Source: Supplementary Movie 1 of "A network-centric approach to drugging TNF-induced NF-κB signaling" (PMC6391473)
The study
The authors use gene expression data and molecular docking to predict small molecules that might act on the signalling pathway from the inflammatory cytokine TNF to the transcription factor NF-κB, then test them with live imaging of single human cells.

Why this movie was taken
It shows the reporter cells responding to TNF; the description mentions no test compound. The cells are U2OS, a human cell line, edited by CRISPR/Cas9 so that RelA, a subunit of NF-κB, carries a fluorescent protein (EGFP in the methods) and is expressed from its own gene locus. Green shows where RelA is and how much there is. TNF is given as 10 ng/mL in the movie description, although the methods state 100 ng/mL. Single panel, wide-field fluorescence. The printed clock runs from 0 to 192 min over 33 frames, about 6 min per frame (the methods say 5 min). Whether TNF was added exactly at 0 min is not stated. No scale bar is visible in the frames supplied.

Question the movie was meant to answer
How does the distribution of RelA within individual cells behave over time in the presence of TNF, and do cells differ from one another?

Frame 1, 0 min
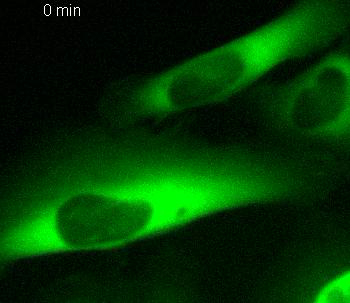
NF-κB is at rest in these cells: RelA-EGFP fills the cytoplasm and is largely excluded from the nuclei, which stand out as dark ovals or lobes in the three cells whose nuclei can be seen clearly. From other work, RelA, mostly paired with p50, is held back by IκB proteins, which mask its nuclear localisation signal and promote its export. When TNF binds TNFR1, the receptor assembles a ubiquitin-based complex that activates the kinase IKK; IKK phosphorylates IκBα, the proteasome destroys it, and the freed RelA enters the nucleus within minutes. There RelA switches on genes including those for IκBα and A20, and newly made IκBα carries it back out. The movie tests how strongly, how fast and how uniformly cells do this.

TNF, if already present, has not yet visibly moved RelA. The faint nuclear signal may be a small shuttling pool, though wide-field light from cytoplasm above and below the nucleus adds to it. RelA looks most concentrated beside the nucleus, probably because the cell is thickest there, and a small round body, perhaps a vacuole, excludes it. The cells already differ: the large elongated cell is much brighter than its neighbour with the indented nucleus, suggesting unequal RelA levels, although cell thickness and focus also contribute.

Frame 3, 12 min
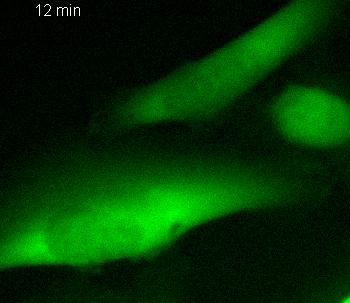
TNF signalling has now released RelA from its cytoplasmic hold. At 6 min, RelA had begun to rise in the nuclei of both elongated cells, but was still lower there than in the cytoplasm. By 12 min the large cell's nucleus has reached about 0.9 of its adjacent cytoplasm and the fainter elongated cell's about 0.8, while the cytoplasm of both has dimmed. That opposite change points to existing RelA moving inward rather than new synthesis, probably because IKK-driven IκBα loss lets import outpace export. The image is softer at 12 min, so some of the lost nuclear contrast may be focus.

Timing differs between cells. The compact cell with the indented nucleus had nearly lost its nuclear exclusion by 6 min, and by 12 min it has drawn in to a bright oval body whose broad nucleus is already modestly brighter than the rim of cytoplasm around it. It has therefore passed an even spread while both elongated cells are still short of one. Rounding piles the cell up over its middle, which raises its overall brightness and perhaps some of the nuclear excess. The large elongated cell still keeps substantial RelA in its cytoplasm.

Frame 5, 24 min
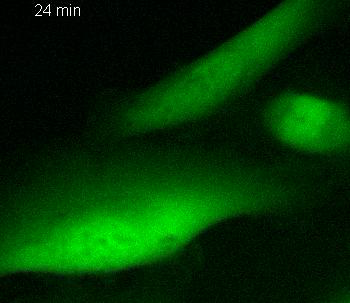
RelA has moved past equal distribution and is now accumulating in the nuclei, so import is outpacing export in all three cells. In both elongated cells, RelA was roughly even across the nuclear boundary at 18 min. By 24 min their nuclei are modestly brighter than most of the surrounding cytoplasm, while the cytoplasmic pools at the ends of the nuclei have faded. Small dark patches within the nuclei are probably nucleoli, which RelA largely leaves empty as it fills the nucleoplasm.

The compact cell stays ahead. Its nucleus, already a little brighter than the cytoplasm at 12 min, rises to about one and a half times the thicker cytoplasm beside it by 24 min, and its indented outline now shows as a bright, RelA-filled shape against a dim rim. The nucleus brightens as the cytoplasm dims, which fits real transfer better than cell rounding alone.

The large cell still holds much RelA beside its nucleus, perhaps because IκB is not fully cleared, though cell thickness adds signal there. Brightness alone therefore does not predict the nuclear share.

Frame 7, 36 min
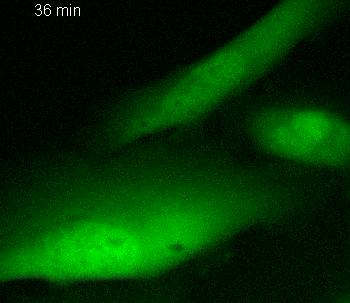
The three cells now diverge: RelA keeps shifting into the fainter elongated cell's nucleus, but the other two have stopped gaining. In the large cell the last inward step comes between 24 and 30 min, when the cytoplasmic pool beside the nucleus, nearly as bright as the nucleus at 24 min, fades and leaves a distinct nuclear edge. The nucleus barely changes during that step, so cell flattening or bleaching may add to the cytoplasmic fall. From 30 to 36 min its nucleus dims slightly while the cytoplasm beside it holds, so import and export are close to balance, and export may be starting to win. The fainter neighbour is still gaining nuclear share, its nucleus rising to about 1.2 times the cytoplasm at its ends.

The compact cell, which led, holds the highest nuclear share but is no longer pulling ahead. Its nucleus dims and shows two unequal lobes, yet it stays about one and a half times as bright as the thicker cytoplasm beside it, because both dim together as the cell elongates. Thinning or a turned nucleus therefore explains the dimming better than RelA export. A fall in the nuclear share itself would be the sign of export.

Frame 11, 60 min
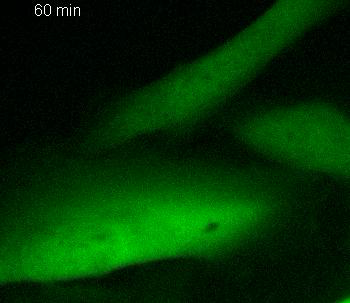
The response is reversing, but not in step: export of RelA now outpaces import in the large and compact cells, while the fainter elongated cell has yet to follow. The large cell gives the best evidence. Its nucleus dims steadily from 36 min, whereas the cytoplasm between nucleus and vacuole-like body stays almost constant, so the nuclear share falls from about 1.2 to an even spread by 60 min. Bleaching would have dimmed both, so RelA is probably leaving the nucleus, with the spreading cytoplasm taking up what leaves.

The compact cell, which filled first and most strongly, holds its nuclear share until about 48 min, then loses it quickly. Its nucleus is still about one and a half times the thicker cytoplasm at 48 min, only slightly brighter at 54 min and no longer separable at 60 min, although the cell is also spreading and dimming overall. The fainter elongated cell dims in nucleus and cytoplasm together, and its nucleus still exceeds the cytoplasm at its ends by about a fifth at 60 min.

The timing in the first two cells fits the known negative feedback: RelA-driven IκBα, once translated, enters the nucleus, strips RelA from DNA and carries it out, while A20 probably restrains IKK. Neither protein is visible here. RelA is not yet excluded from any nucleus as at rest.

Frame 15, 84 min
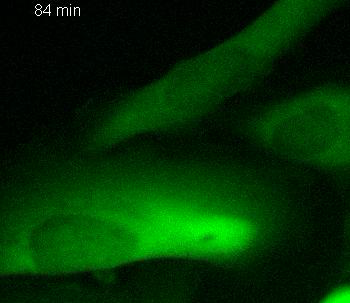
Export has now carried RelA past an even spread and back to nuclear exclusion in all three cells, so IκB again holds most of it in the cytoplasm, at least for this cycle. The large cell crosses first: its nucleus is already dimmer than the adjacent cytoplasm at 66 to 72 min and a clear dark oval by 78 min. The compact cell, which led entry, stays nearly even until 72 min and shows a dark nucleus by 84 min. The fainter elongated cell, still enriched in its nucleus at 60 min, reaches an even spread only near 72 min and has the weakest exclusion at 84 min. The cell that led entry therefore does not lead the return, though sharper focus may exaggerate how abruptly the edges appear.

The nucleoli of the large and compact cells lose their dark contrast as the nucleoplasm around them empties, which supports real RelA loss. The large cell's cytoplasm brightens most at its blunting tip, where retraction and thickening probably add to returning RelA. Nuclei still carry some signal, either residual RelA or out-of-focus cytoplasm.

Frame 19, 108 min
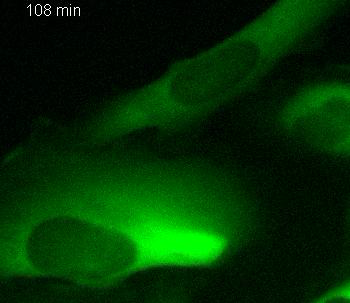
Export keeps winning: the nuclei have returned to an exclusion resembling the resting state at 0 min, with no sign yet of a second RelA entry. The large cell's nucleus darkens steadily through 108 min while the cytoplasm beside it stays bright, so residual nuclear RelA is still leaving. The fainter elongated cell, which had the weakest contrast at 84 min, gains a clear dark nucleus by 96 to 102 min and then changes little. The compact cell's nucleus also remains dimmer than its cytoplasmic crescent, but the cell is leaving the field and is harder to judge. Resynthesised IκBα, perhaps with A20 restraining IKK, probably now holds most RelA outside.

The large cell also withdraws its tip toward the nucleus, and the signal there intensifies far more than the modest nuclear loss seems able to supply. Thickening cytoplasm is the likelier cause, and probably also hides the small vacuole-like body. In other cells under sustained TNF, fresh IκBα loss can start another cycle, roughly 100 min after the first.

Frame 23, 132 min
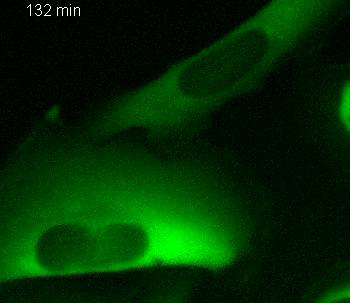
NF-κB stays held in the cytoplasm, with no second wave of RelA entry by 132 min. The large cell keeps a dark nucleus throughout, and the fainter elongated cell's nucleus stays as dark as before or slightly darker against its cytoplasm. Rebuilt IκBα therefore probably still outweighs any continuing IKK activity. A second cycle could simply be late, or TNF signalling may have weakened; these frames cannot separate the two. The compact cell has almost left the field, so its nucleus can no longer be judged.

The main change is mechanical. The large cell's nucleus starts to indent at 114 to 120 min and by 132 min is pinched into two lobes, while the cell edge beneath it straightens. Contractile actin along that edge, or perinuclear cytoskeleton, may be folding it. Signal in the cleft is probably cytoplasm lying there, not RelA entry. The cell shows no mitotic rounding, and RelA exclusion suggests an intact nuclear envelope, so this is not evidence of division.

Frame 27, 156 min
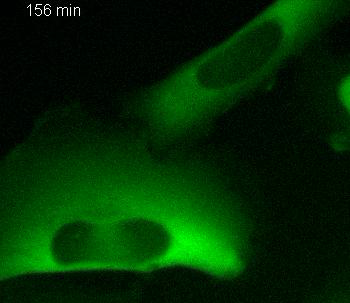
NF-κB remains locked in the cytoplasm through 156 min: both measurable nuclei stay dark, so there is still no second wave. The fainter cell's cytoplasm brightens while its nucleus does not, but it is also pulling its trailing end away from the large cell and moving off with its nucleus. Shortening and thickening probably concentrate the signal, rather than new RelA.

In the large cell, the band between the two nuclear lobes widens and brightens, while the lobes stay dark. RelA entering a continuous nucleus should spread through both lobes well within a frame interval, so this is better explained by cytoplasm in a deepening groove above or below the nucleus. The lobes still seem joined, and one wide-field plane cannot show how deep the fold goes. The nucleus shifts toward the bright tip, which extends slightly as its most intense region shrinks; this fits cytoplasm thinning out there. Thin ruffles change along the cell's opposite margin, so actin-driven remodelling continues while NF-κB stays quiet.

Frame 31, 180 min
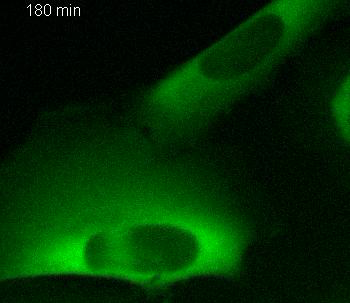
NF-κB stays in the cytoplasm through 180 min. Both measurable nuclei remain dark, so rebuilt IκB probably still holds RelA, and no synchronous second wave has appeared. A little more of the compact cell is visible again, but not enough to judge its nucleus.

In the large cell, the nucleus keeps sliding steadily toward the tip. The lobe behind shrinks while the lobe ahead enlarges, because the cytoplasm-filled groove moves less than the nucleus and so ends up closer to its rear. This suggests the nucleus is being drawn past a fairly fixed constraint, perhaps an actin or other cytoskeletal bundle, with its contents shifting forward. Rotation of a folded nucleus could look similar. The increasingly unequal lobes and lasting RelA exclusion further argue against division.

The brightest cytoplasm shifts from the tip to behind the nucleus, probably displaced as the nucleus moves forward, so it reports cell thickness rather than new RelA. The nearby cell edge also draws into a point, suggesting a local adhesion under tension.

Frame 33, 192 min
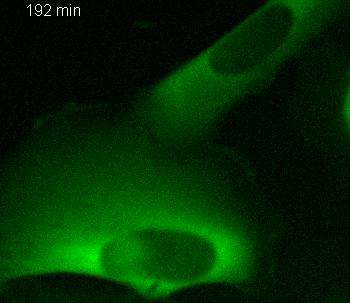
NF-κB ends the movie held in the cytoplasm: the fainter cell's nucleus stays dark as it moves farther from the large cell, and most of the large cell's nucleus is dark too. Both cells that could be followed throughout therefore made one RelA pulse, entering within about 24 min and excluded again by about 84 min, with no second wave by 192 min. Rebuilt IκB with weakened IKK activity would explain this, but neither is measured. The cells differed mainly in timing and depth of the response, though three cells are too few to define a population.

The large cell's nucleus keeps sliding toward the tip and its two lobes now read as one oval outline, which favours a single folded nucleus over two separate ones. Whether the fold is relaxing is unclear: the bright band across the nucleus is as strong as at 180 min, and the boundary behind it fades mainly because the rear lobe brightens. The groove now travels largely with the nucleus, lagging only a little, which weakens my idea of a fixed constraint. The front stays dark while the rear brightens, so cytoplasm above or below the rear lobe is likelier than RelA entry.

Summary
TNF normally activates IKK, which triggers IκBα destruction and frees NF-κB to enter the nucleus; RelA then induces IκBα and A20, which end the response. The movie shows only RelA, so these steps are inferred from other work. At 0 min RelA was mostly cytoplasmic in the three cells that could be judged. By 12 min the compact cell's nucleus already exceeded its cytoplasm, while the two elongated cells were near even; by 24 min all three nuclei exceeded most of their cytoplasm. The large cell's nuclear share peaked near 30 min and fell to an even spread by 60 min. The compact cell held a stronger nuclear excess until about 48 min, then lost it by 60 min, and the fainter elongated cell stayed enriched to 60 min and was even near 72 min. By 84 min all three nuclei were again darker than their cytoplasm. Exclusion then deepened and persisted to 192 min in the two cells that stayed in view. Rebuilt IκB probably held RelA there, while the cells continued to move and change shape.

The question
RelA makes one transient nuclear pulse: cytoplasmic at 0 min, nuclear-enriched at 24 to 36 min, back to an even spread between about 60 and 72 min and excluded again by 84 min. No second pulse appears by 192 min in the two cells that can be followed. Cells differ in brightness, nuclear share and timing: the compact cell fills first and most strongly, the large cell is first to decline and to regain clear exclusion, and the fainter elongated cell returns last. The movie answers the question partly: the redistribution is clear, but three cells cannot define population variability. Shape, focus and wide-field blur limit comparison. Without an untreated control or a stated addition time, TNF causation and exact delays are not established here.

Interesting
The large cell's nucleus indents from 114 to 120 min, looks two-lobed at 156 min and has nearly one oval outline by 192 min, though a bright band still crosses it. The same nucleus had a shallow shoulder at 0 to 6 min, so this may be a weak spot that folds under cytoskeletal force. I am fairly confident of folding, but not of its cause, its reversal or any link to TNF. Confocal stacks with DNA, lamin and actin labels, with and without myosin inhibition or TNF, would test this.

Leading entry did not predict leading re-exclusion. Activation and feedback may vary independently between cells; confidence is low with three cells. Tracking many cells with a nuclear marker, while reporting IκBα and A20 levels, would test it.

No second pulse came in the roughly 160 min after the peak. In TNF-treated neuroblastoma cells RelA cycles about every 100 min on average (PMC4935804), and in mouse fibroblasts about 2.2 h is the median, with about a fifth of cells not oscillating (PMC2747007). These U2OS cells may be strongly damped, or TNF signalling may have faded. Confidence is low with two cells. Longer recording of many cells, IκBα measurement and fresh TNF late in the recording could distinguish these.

